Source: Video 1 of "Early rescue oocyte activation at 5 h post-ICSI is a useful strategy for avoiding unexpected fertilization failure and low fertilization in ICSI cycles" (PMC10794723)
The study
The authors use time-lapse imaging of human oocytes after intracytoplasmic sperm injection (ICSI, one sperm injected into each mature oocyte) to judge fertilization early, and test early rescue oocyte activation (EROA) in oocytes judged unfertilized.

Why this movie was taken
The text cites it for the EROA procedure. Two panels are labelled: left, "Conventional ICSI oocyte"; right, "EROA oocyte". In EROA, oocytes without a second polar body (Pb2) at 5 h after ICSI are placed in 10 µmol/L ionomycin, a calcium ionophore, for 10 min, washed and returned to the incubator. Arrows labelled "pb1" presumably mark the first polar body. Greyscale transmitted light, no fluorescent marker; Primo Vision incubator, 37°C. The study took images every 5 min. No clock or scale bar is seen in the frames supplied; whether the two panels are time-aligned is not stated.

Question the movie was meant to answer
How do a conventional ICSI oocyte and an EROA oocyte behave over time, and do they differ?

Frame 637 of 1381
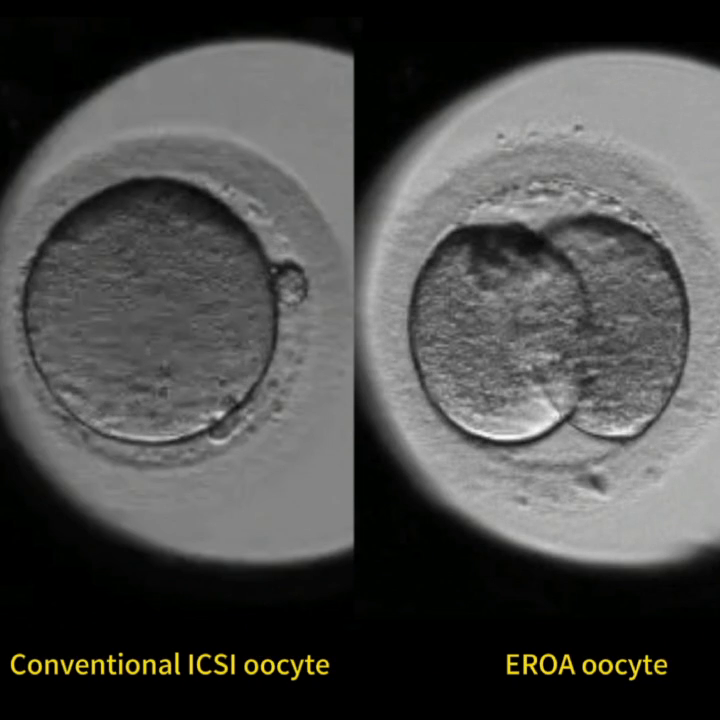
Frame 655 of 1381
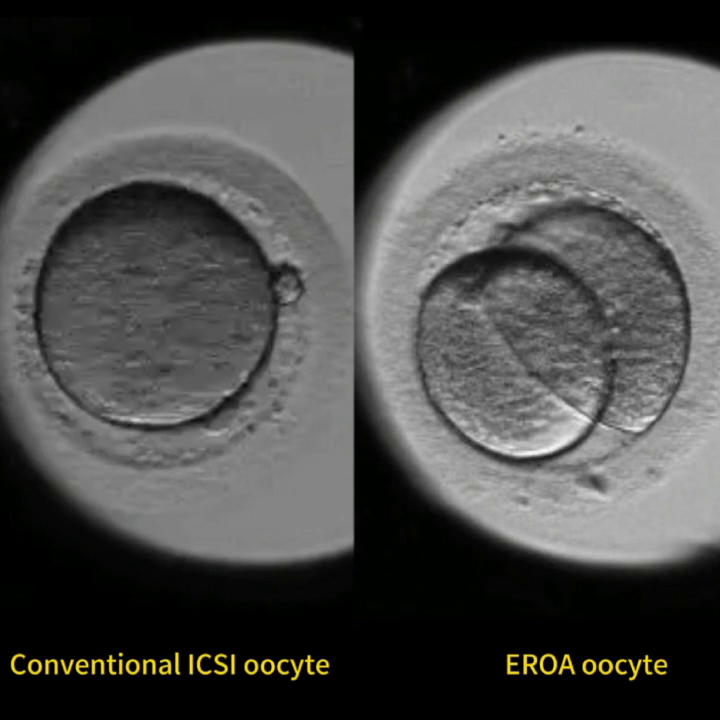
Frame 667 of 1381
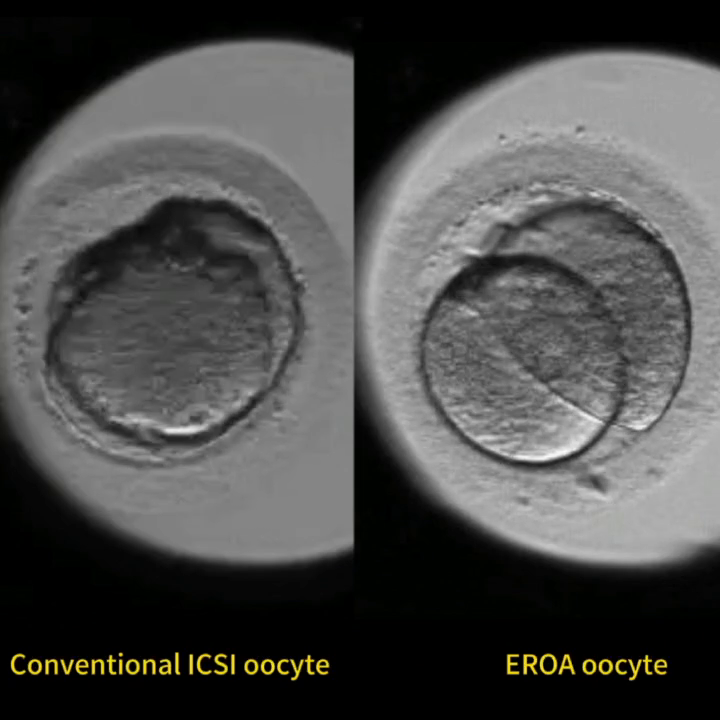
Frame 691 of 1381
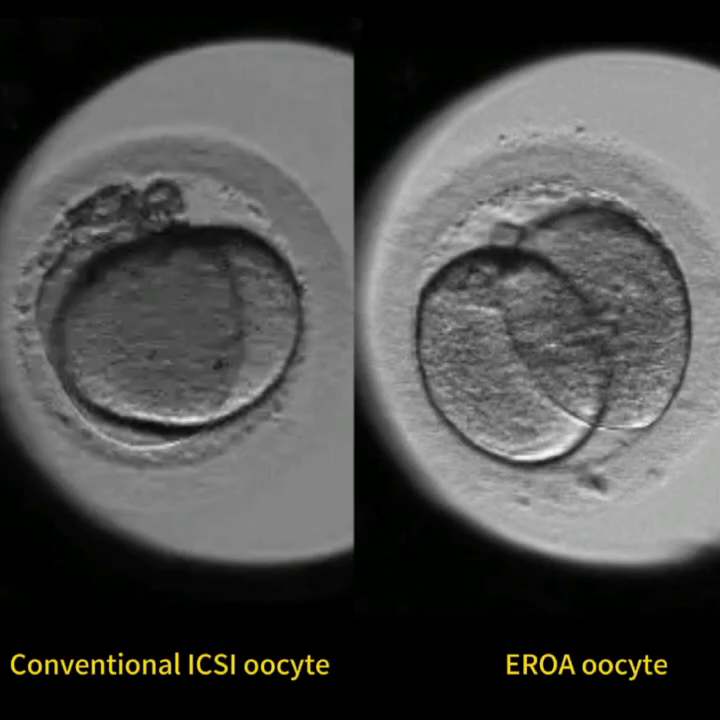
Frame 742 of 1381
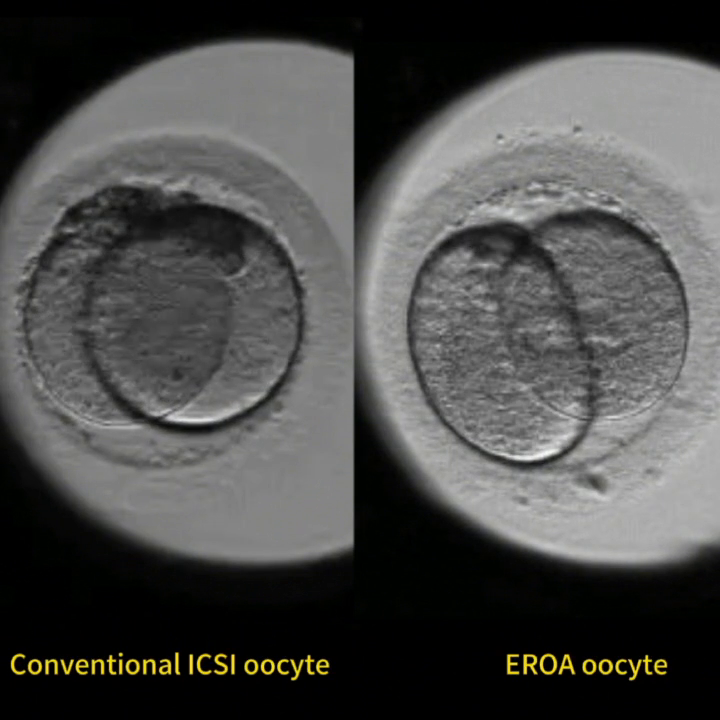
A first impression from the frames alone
The shrinkage before cleavage may be anaphase elongation seen end-on, not volume loss. Seen: the projected diameter falls by about 6% between 637 and 655 while the zona stays put. Two nearly concentric outlines appear at 667 and slide apart by 709, so the daughters were stacked along the light path. Inference: a cell elongating along the viewing axis at constant volume should narrow in this view. A 6% narrower width needs only about 13% more length. This would replace the earlier reading of fluid loss or cortical contraction, and would make end-on narrowing a label-free sign of the division axis. A focus change remains possible.

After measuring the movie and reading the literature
Egg looks narrower, probably because it divides end-on
Just before its first division becomes visible, one human fertilized egg looks about 6% narrower; it is probably stretching along the line of sight, because the one other egg in the film, which divides sideways, lengthens one way and narrows the other, but depth was never measured.

The test that would settle this, measuring the egg's depth from a focal stack, cannot be run: the film has one view of each egg. There is also only one end-on and one side-on first division, and the other movie shows none in the frames sampled. What follows is therefore a reading of two eggs.

A cell starting to divide stretches along the future division axis and slims across it. Seen from the side it becomes oval; seen from the end it should look like a circle that narrows. The conventional ICSI egg appears to do the latter. Its diameter is steady at 255.3 +/- 0.4 px over frames 622-649, 0.7% lower at 652 and 5.7% lower at 655. A second tracker gave 6.6%. The 12.8 px step compares with at most 1.4 px in 142 earlier steps. The first reader's timing needs correcting: the fall is sudden, and nested outlines appear at 658. The daughters then slide apart, so they had been stacked. The surround does not move, and static patches stay as sharp as before, within 1.5 SD, although one well-edge patch in a check was softer at 655.

The EROA egg divides side-on, though it was treated with ionophore. Before its clear furrow it is 3.8% longer and 3.8% narrower, with equivalent diameter unchanged at +0.3%; at the next sampled frame it is 6.3% longer and 10.5% narrower, with smaller narrowing, 7-8%, from the trackers. So the side-on egg does not shrink all round, and its narrowing is of the size seen end-on.

Two measurements count against the simple version. A 5.7% narrowing at constant volume needs about 12.5% more length, and the side-on egg gained only 4-7%. Its silhouette volume, assuming symmetry, fell 3% and then 6% by hand reading, while trackers ranged from -9 to +1%. Some real volume loss, or rounding of a flattened egg, may contribute. Uniform shrinkage alone would require about 16% loss in one sampled step. Elongation along the light path is inferred; anaphase is not visible.

The paper does not report it in the passages read, nor in its three figures. The biology is known: mouse zygotes elongate and slim minutes before the first furrow and often tilt out of focus, so daughters overlap (PMC8713988). What is left is one human example seen nearly end-on, and a caution that apparent shrinkage in one plane may be a matter of viewing angle. It does not establish a marker of division axis.

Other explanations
1. Volume loss alone (about 8%): would need about 16% of the volume lost in one sampled step if uniform. For: side-on silhouette volume falls 3-6% by hand reading, and PMC2198941 reports 20-50% loss in cultured cells from prophase to metaphase. Against: the side-on egg keeps its equivalent diameter within +0.3%, and the PMC2198941 loss is recovered by late cytokinesis. A part contribution is quite possible.
2. Rounding of a flattened egg (about 12%): a disc growing taller narrows in plan view; PMC8713988 reports area falling as zygotes round up just before elongation. Against: sudden, and nested outlines follow at the next sampled frame. Not excluded without depth.
3. Focus or stage change (about 2%): static patches within 1.5 SD; one well patch in a check was softer. A small unrecorded focal step remains possible.
4. Contour error: rejected as the cause; seen by eye and by two trackers.
5. Furrow already begun out of sight at 655: compatible with the main explanation and likely, so 'before cleavage' may mean only before the furrow is visible end-on.

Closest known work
Nearest: PMC8713988 (opened), mouse zygotes with some abnormal human ones. Same: elongation along one axis and slimming across it, first step about 4 min before the first indent (22 of 25), length/width 1.07 at first step and 1.25 at one indent; the elongating axis often tilts out of focus and daughter outlines overlap; area changes cannot be read as volume without the third dimension. Different: measured in or near the plane; no all-round end-on narrowing used as a sign of axis in the passages read. Left as new: one human ICSI zygote seen nearly end-on, beside one side-on.
PMC8490981 (opened): HeLa cells lengthen and narrow from anaphase onset before the furrow is specified; same shape change, other cell.
PMC2198941 (opened): mitotic volume loss; a rival.
PMC5081708 (opened): human cleavage planes in Primo Vision; no narrowing in passages returned.
PMC6814755 (opened): rhesus cleavage axes; no narrowing in passages returned.
PMC11741683 (opened): search terms found only a reference.

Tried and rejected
First EROA contour tracker: false dip at 565-568, misplaced lower edge; dropped. Template trackers misfit the lower edge and disagree on volume by 8-9%; replaced by hand reading of unwrapped outlines, itself one reader with about 1 px error. Second cleavage of the ICSI egg as another end-on case: furrows lie in the plane. Daughter size after 700 as a volume test: depth unknown. Polar-body registration after 655: the body moves. Time calibration: no clock, and only every third frame.

